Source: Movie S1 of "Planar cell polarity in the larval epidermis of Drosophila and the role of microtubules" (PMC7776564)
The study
The authors investigate planar cell polarity, the coordinated orientation of cells within the plane of an epithelium, in the ventral abdominal epidermis of living second-stage Drosophila larvae. One question is whether microtubules are involved in it.

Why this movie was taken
It is the representative example of a cell from the anterior compartment of a segment (row 7, a row without denticles, right hemisegment), otherwise wild type. EB1::EGFP (green) marks the tips of growing microtubules, which appear as moving spots called comets. It is expressed in clones, to avoid strong signal from the underlying muscle. A single apical confocal plane (0.773 µm) was imaged live through the cuticle every 5.16 s for about 4 min. Left: the recording. Right: the same recording with manual tracing of 200 comets across the cell; coloured numbers identify tracks. Anterior is left, medial is down. Scale bar 5 µm. No clock is printed.

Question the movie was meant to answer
In which directions do microtubules grow in this cell, relative to the body axes?

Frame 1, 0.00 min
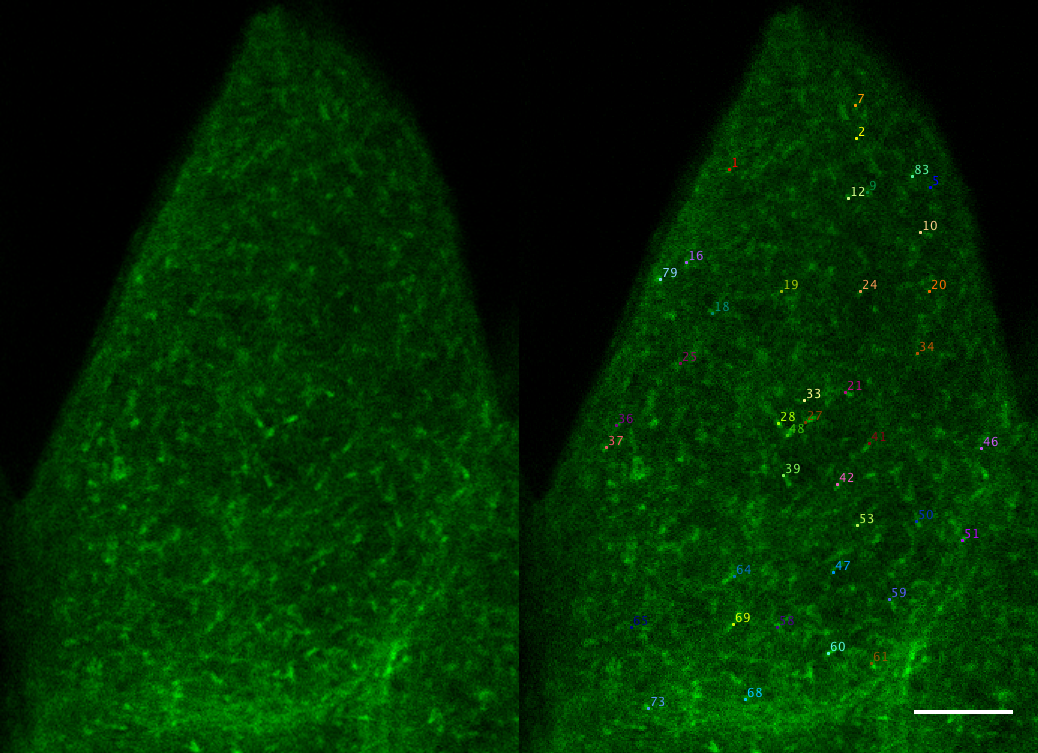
This polyploid larval epidermal cell has a dense apical network of dynamic microtubules, and the movie asks whether their growth has a preferred direction in the plane of the epithelium. Each microtubule grows by adding tubulin at its plus end. EB1 binds the freshly added, GTP-like lattice there and falls off as the lattice matures, so EB1::EGFP forms a short comet that marks growing tips only; pausing, shrinking and older stretches go largely unmarked. If most plus ends pointed one way along the anteroposterior axis, motors could carry polarity proteins preferentially toward one face of the cell; in fly wing cells a subtle plus-end bias has been proposed to do this [PMC8061702]. This row 7 cell makes no denticles, but it still belongs to the polarised epidermis.

At the start, growing ends are abundant across the whole apical plane, from the narrow lateral tip to the broad medial part. The specks and short streaks point many ways, with only a weak lean toward an oblique, mostly mediolateral axis, roughly parallel to the cell's anterior edge. A brighter oblique strand near the medial, posterior side could be bundled microtubules or signal at a cell border. The dark flanks fit neighbours outside the clone. A comet in one still frame shows at best an axis, not a heading.

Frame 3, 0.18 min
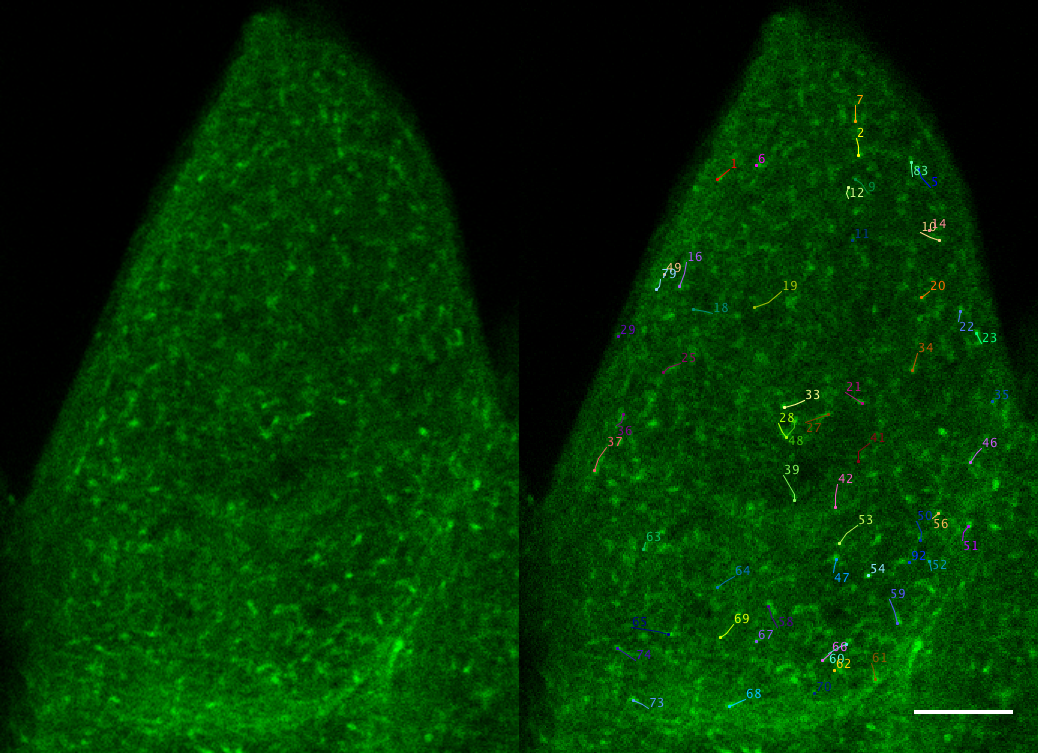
Individual plus ends can now be followed, and neighbouring microtubules in this cell grow in different, sometimes opposite, directions. Near the cell centre, one traced tip (33) advances anteriorly while another a micron or two away (27) heads posteriorly. Close to the posterior edge, comet 83 grows laterally, whereas 7 and 2, near the lateral tip, grow medially. Apical microtubules here are therefore of mixed polarity, not one parallel array. More of these first tracks have a medial component than a lateral one, but this small sample cannot establish a bias.

In about 10 s, the tips cover roughly 0.8 to 1.9 µm, or 0.08 to 0.18 µm/s, and many paths stay nearly straight, as expected for tubulin addition to stiff polymers. Track 24 has ended and new ones have started: growth is probably stopping and restarting, though tips entering or leaving this single thin plane would look the same.

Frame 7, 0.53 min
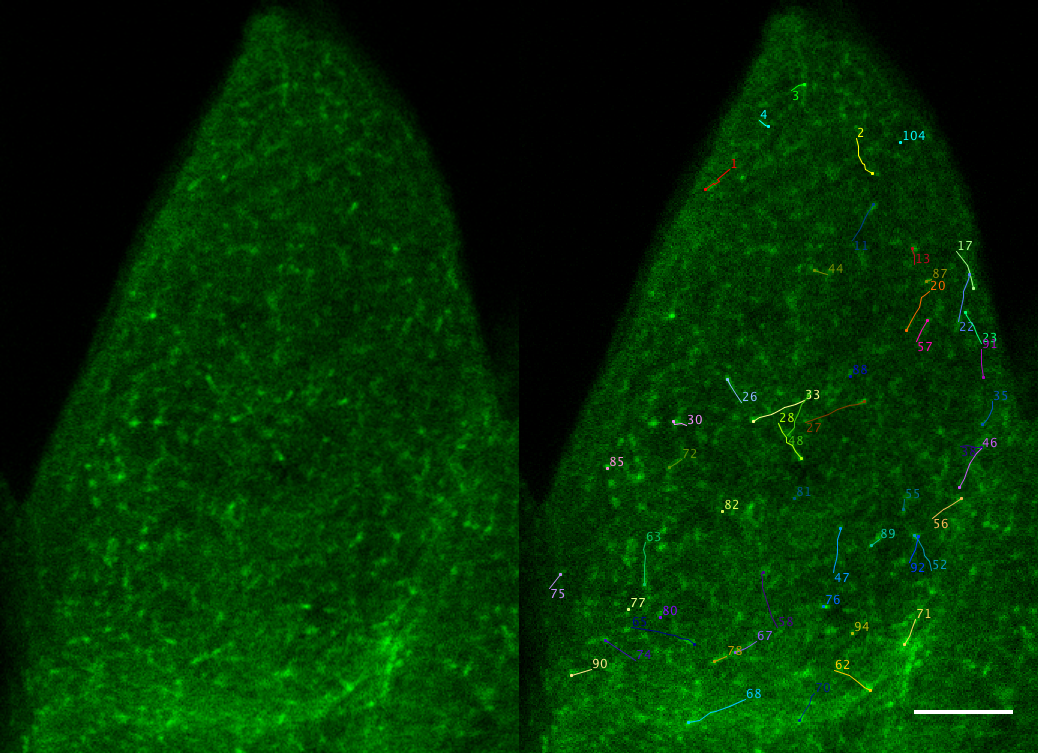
Growth continues at roughly steady state: individual microtubules start and stop, but the apical array stays populated and keeps its mixed polarity. Neighbours near the cell centre have kept opposite headings for another 20 s, 33 advancing about 1.7 µm anteriorly and 27 about 2 µm posteriorly, so their divergence was not momentary jitter. Elsewhere 47 grows laterally while 63 grows medially. These longer runs average about 0.06 to 0.11 µm/s.

Near the posterior edge, most traced tips run roughly parallel to the border but in both directions: 22 and 23 laterally, 17, 46 and 91 medially. The cortex is probably deflecting stiff microtubules along itself, which would align their axes without choosing a heading; the anchoring of minus ends could do the same.

Tracks 39, 42 and 69 ended early, while 40 and 31 appeared and vanished within the interval. Catastrophe or pausing is likely, although leaving the plane remains possible. No common anterior or posterior heading is apparent so far.

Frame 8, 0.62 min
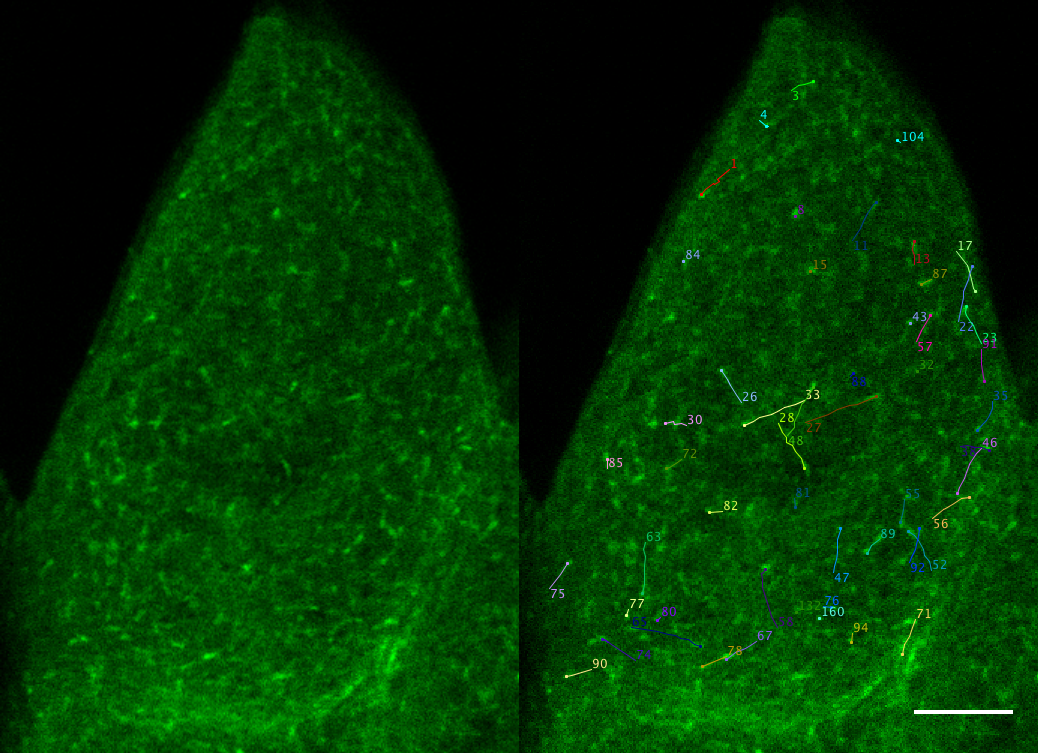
Microtubule growth stays at steady state over this single 5 s step, and the mixed polarity persists. Most plus ends in the middle and medial parts of the cell advance about 0.5 to 0.7 µm (0.09 to 0.13 µm/s): 33, 82 and 78 run mainly anteriorly, 27 posteriorly, 63 and 28 medially. Near the anterior side, 85 and 75 grow laterally while 30 edges anteriorly along a slightly kinked path.

Some ends along the posterior border look slower: 17, 23, 46 and 91 gain only about 0.2 to 0.3 µm. Their neighbour 22 still gains nearly 0.45 µm, close to its earlier pace, so border contact alone does not explain the slowing. Pushing against the cortex may hinder tubulin addition at individual tips, but paths tilting out of the plane would also look short, and one interval is thin evidence. Away from the border, 47 has barely moved, consistent with a pause.

Tracks 2, 20, 62 and 68 have ended while 43, 84 and 160 have started, so active ends are being replaced in different parts of the cell.

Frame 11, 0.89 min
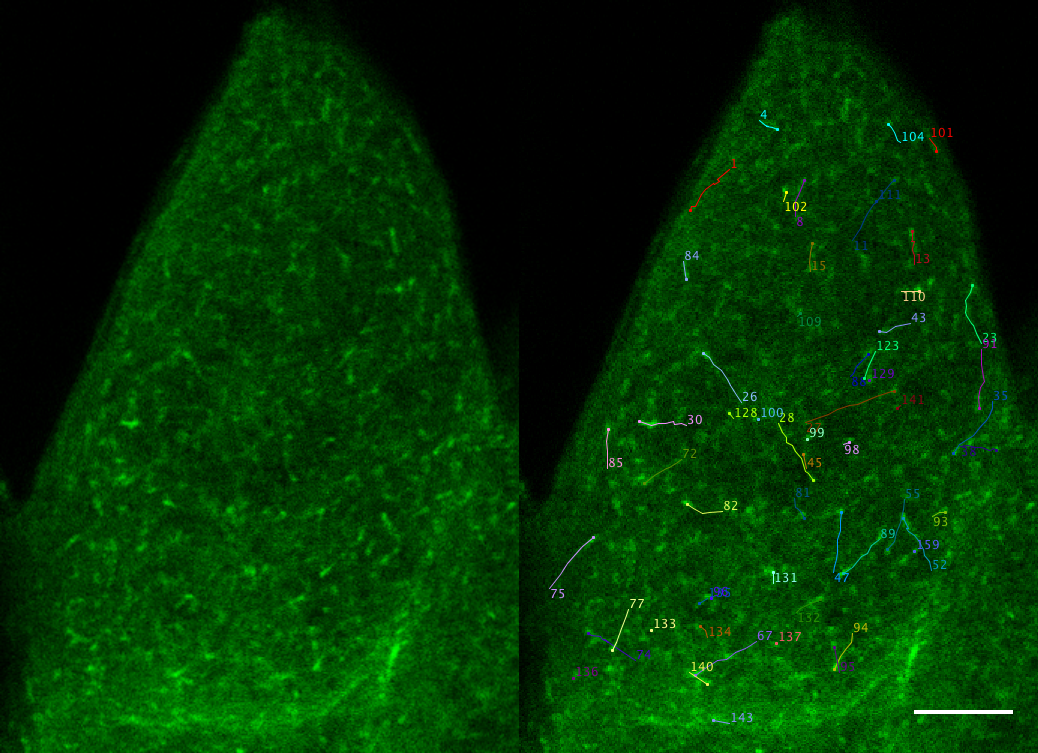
Turnover in the apical array is now replacing many of the first microtubule ends, yet its mixed polarity persists. Over about 15 s, 75 advances roughly 1.8 µm laterally and posteriorly and 85 about 1.6 µm laterally, while 77 covers nearly 2 µm medially. In the middle, 43 and 30 head anteriorly as 27 still creeps posteriorly. Many long runs now have a strong mediolateral component, split between both headings. This hints at a shared axis without a shared direction, but the sample remains small.

Individual ends also change pace: 28 nearly stalls, then resumes, and 47, which had looked paused, gradually speeds up laterally. Pausing and recovery would fit dynamic instability, though tilt out of the plane could mimic it.

Tracks 17, 22, 33, 46, 56, 63 and 71 have ended, while 101, 123 and 140 have started. Along the posterior border, 23 and 91 keep opposite headings at about 0.07 and 0.09 µm/s, so the suggested slowing there was probably transient, weakening the case for cortical hindrance.

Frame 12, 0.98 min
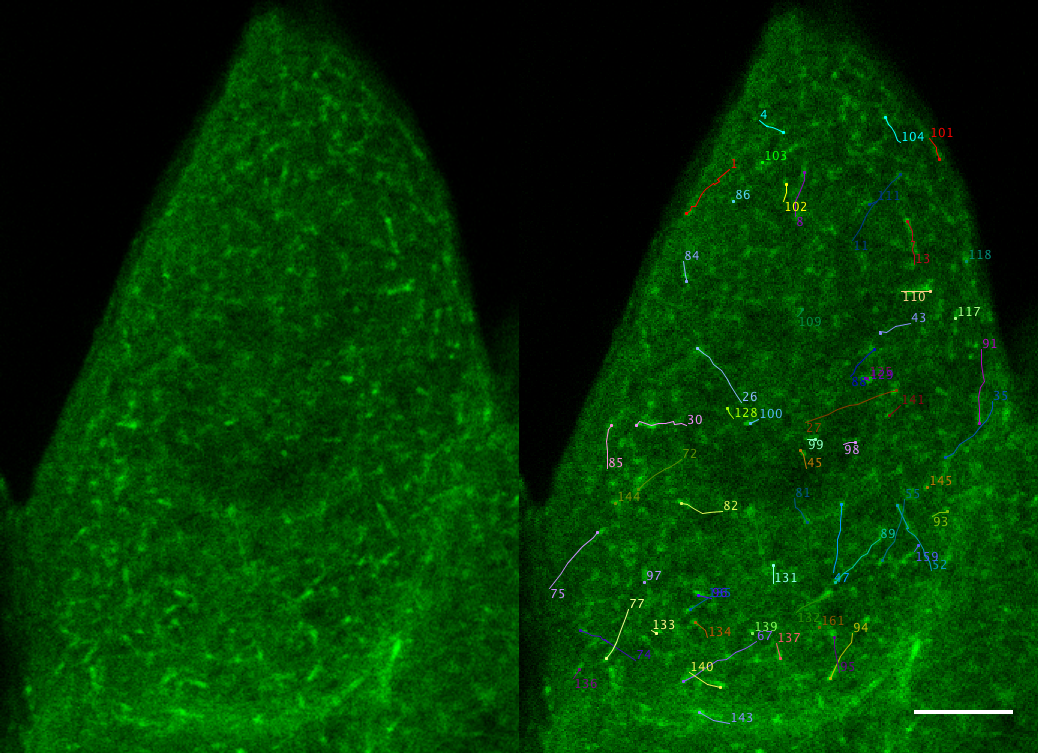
The apical array keeps growing at steady state, and nearby microtubules still differ in axis as well as heading. Near the posterior side, 13 adds about 0.5 µm laterally while 110, a few microns away, adds about 0.5 µm posteriorly, almost at right angles. In the medial part, 140 grows posteriorly as 143 grows anteriorly and laterally, and 77, 94 and 137 grow medially. Runs along the anteroposterior axis are therefore still common, so any mediolateral preference is loose rather than exclusive.

Pace varies between ends: 91 advances about 0.8 µm medially along the posterior border (0.15 µm/s), further weakening cortical hindrance there. Meanwhile 30, 75 and 85, toward the anterior side, gain only 0.2 to 0.3 µm, and 43 and 84 barely move. These are probably local pauses, though one interval cannot exclude tilt out of the plane.

Tracks 23, 28 and 123 have ended, while 86, 97, 103, 117, 139, 144 and 145 have appeared at scattered sites, so replacement is not confined to one side of the cell.

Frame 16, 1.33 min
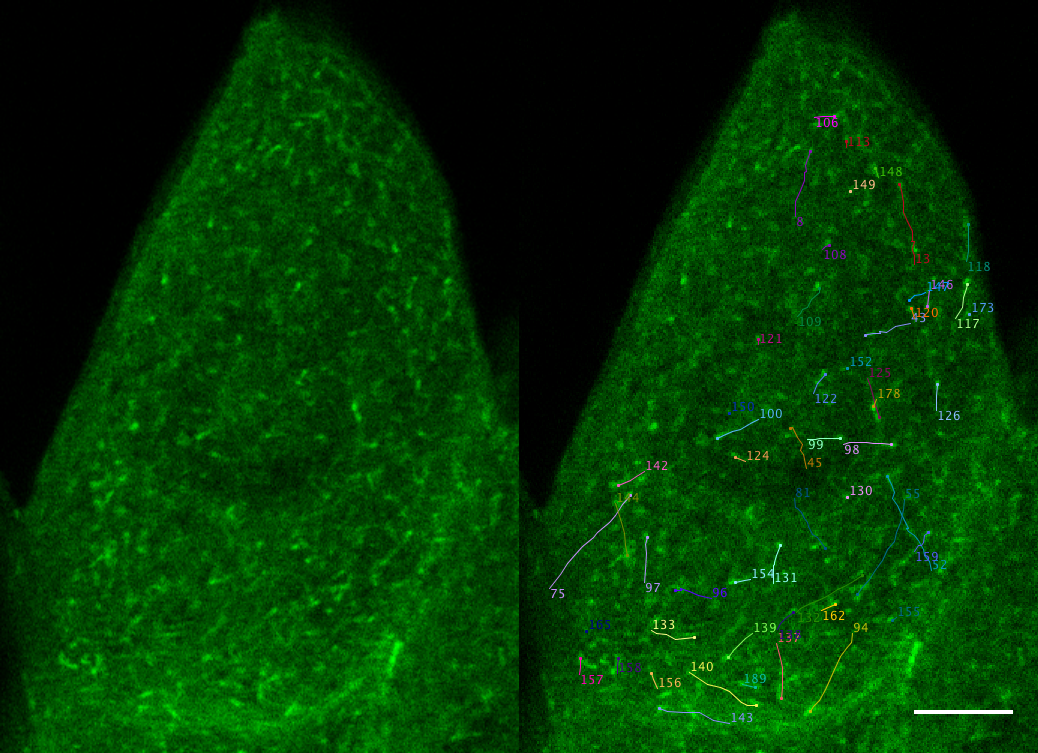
Nearly half a minute more of steady growth renews much of the apical array without giving it one polarity: runs along the anteroposterior axis go both ways. Near the cell centre, 100 advances about 1.8 µm anteriorly while 98 gains as much posteriorly. In the medial part, 140 and 143 diverge posteriorly and anteriorly by about 2 µm each. Medial and lateral headings coexist too (137 versus 97), and such mediolateral runs are the commoner kind: about 47 of 67 moving tips lie closer to that axis than to the anteroposterior one. This supports a loose shared axis without a shared heading.

Near the posterior border, 117, 118 and 126 now grow laterally, whereas 91 grew medially before ending. Their axis still follows the border without a fixed heading, as cortical guidance would predict. Farther inward, 52 and 55 have followed crossing paths with lateral and medial headings, so overlapping microtubules need not share polarity.

Growth remains near 0.1 µm/s in many runs, though 43 only creeps. Long-lived 27, 47 and 82 have ended as new ends appear throughout the cell, consistent with dynamic instability.

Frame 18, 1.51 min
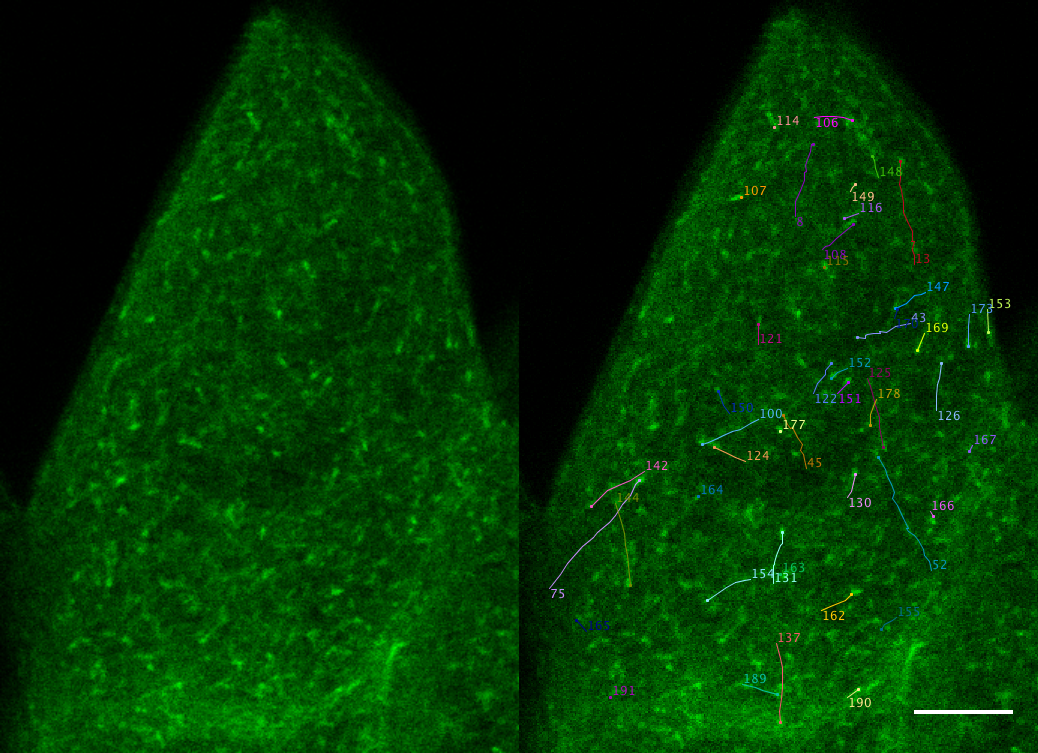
Plus ends keep growing in opposite directions within short distances, so the apical array stays mixed in polarity. On the anterior side, 142 advances about 1.8 µm anteriorly and medially, beside 75, which still grows posteriorly and laterally at about half that pace. In the medial half, 154 and 162 show the same near-antiparallel headings.

Along the posterior border, 173 and the new 153 grow medially where 117 and 118 recently grew laterally, while 126 nearby continues laterally. This again fits guidance along the cortex with no fixed heading. Tip 153 covers about 1.2 µm in the latest step. Most other tips also jump about one and a half to two times their usual distance there, so a frame is probably missing and 153 grew at about 0.11 µm/s: not slowed by the border, but not unusually fast either.

Many medial tracks end, including 94, 133, 140 and 143. EB1 comets remain abundant there, so this is probably ordinary turnover, bunched together by the longer gap, rather than coordinated catastrophe. Replacements start elsewhere, such as 107 and 114 near the lateral tip.

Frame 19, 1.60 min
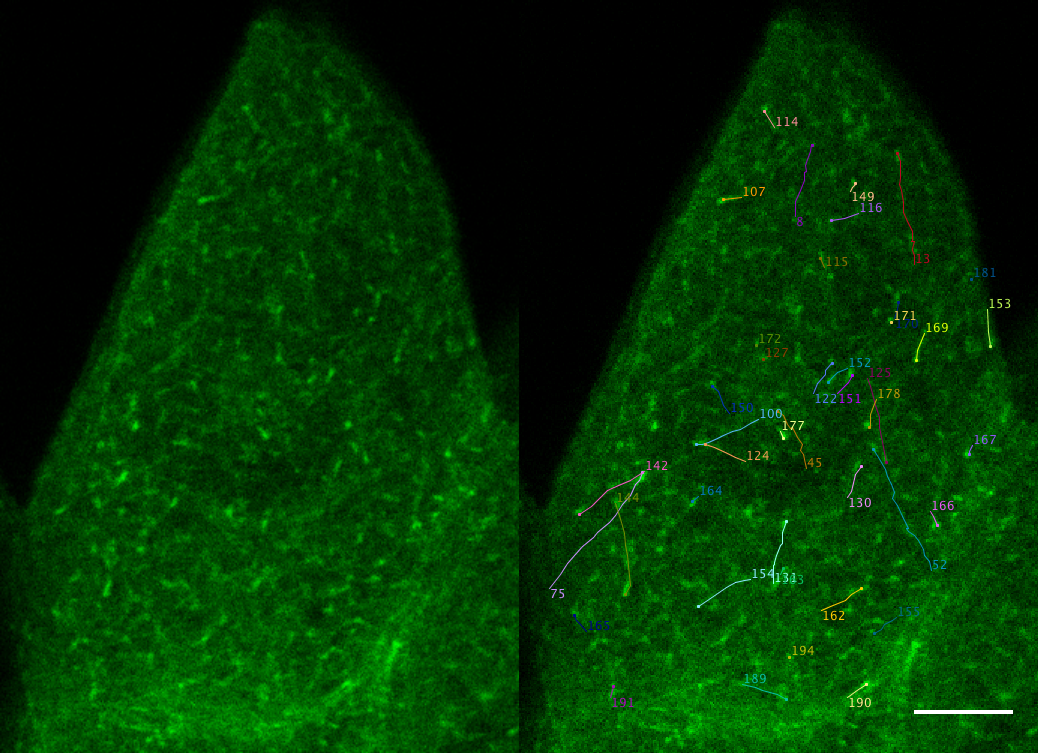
Plus ends of mixed polarity keep passing close to one another. In the middle of the cell, 125 advances about 0.8 µm medially while 52 grows about 0.4 µm laterally, taking their tips past each other less than a micron apart. Nearby, 151 and 152 also grow in nearly opposite directions, so microtubules probably overlap antiparallel without halting one another.

On the anterior side of the centre, 124 reaches the path of 100 as 100 bends to run straight anteriorly. They may be aligning side by side, perhaps through a crosslinker, but a simple crossing would look the same so far.

Pace remains uneven: 107 and 114, near the lateral tip, grow at nearly 0.2 µm/s, whereas 8, 122 and 149 barely move. Because those slow ends are still traced as EB1 comets, they may be adding tubulin very slowly rather than fully pausing.

Tracks 43, 106, 108, 121, 126, 137, 147, 148 and 173 have ended, while 127, 171, 172, 181 and 194 have started, continuing the scattered turnover.

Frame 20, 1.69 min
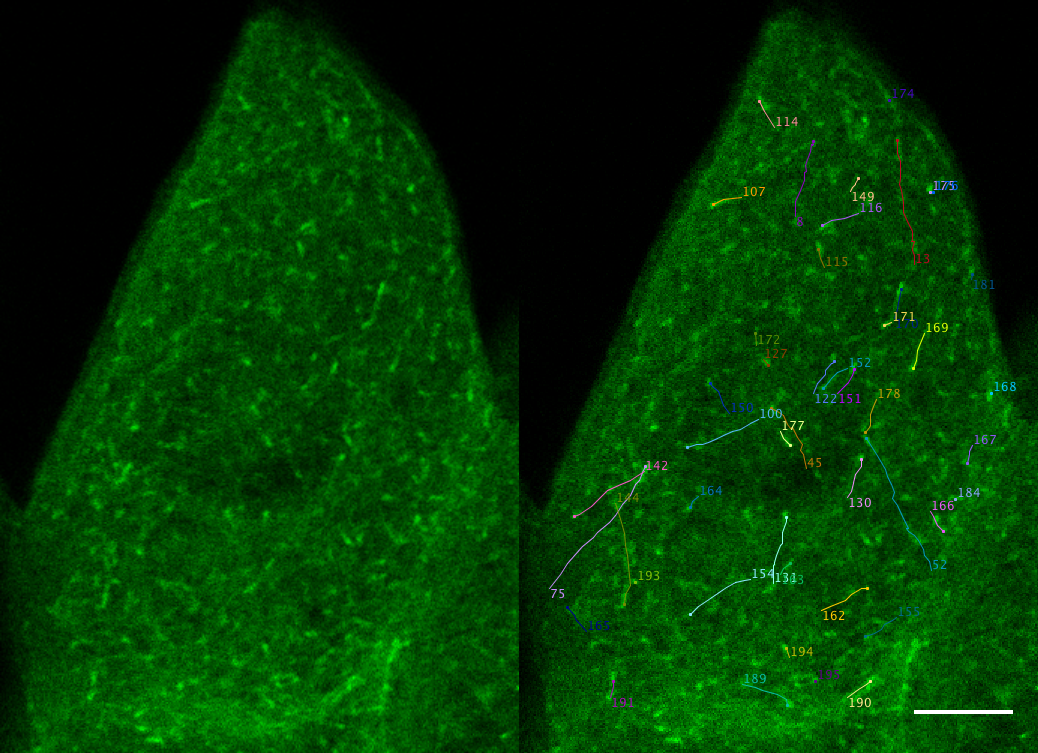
The plus ends at the centre of the cell now grow toward each other rather than past each other. Tip 52 adds about 0.7 µm laterally and anteriorly while 178 adds about 0.3 µm, mainly medially, narrowing their gap from roughly 1.1 to 0.3 µm. This keeps the local polarity mixed, and what happens when they meet is still open.

Track 124 ends where it reached the path of 100, while 100 gains another 0.5 µm anteriorly. The possible side-by-side alignment is therefore not borne out. Tip 124 may have undergone catastrophe, left the plane, or become indistinguishable from 100's comet.

Near the posterior side, 13 grows laterally at about 0.13 µm/s, faster than in the previous step. Farther medially, 171 extends anteriorly from near the start of 170, which grows laterally, so growth sites close together do not impose a common heading.

Tracks 125 and 153 also end. New tracks include 175 and 176, starting almost together near the posterior border; shared nucleation is possible, but their coincidence alone cannot show it.

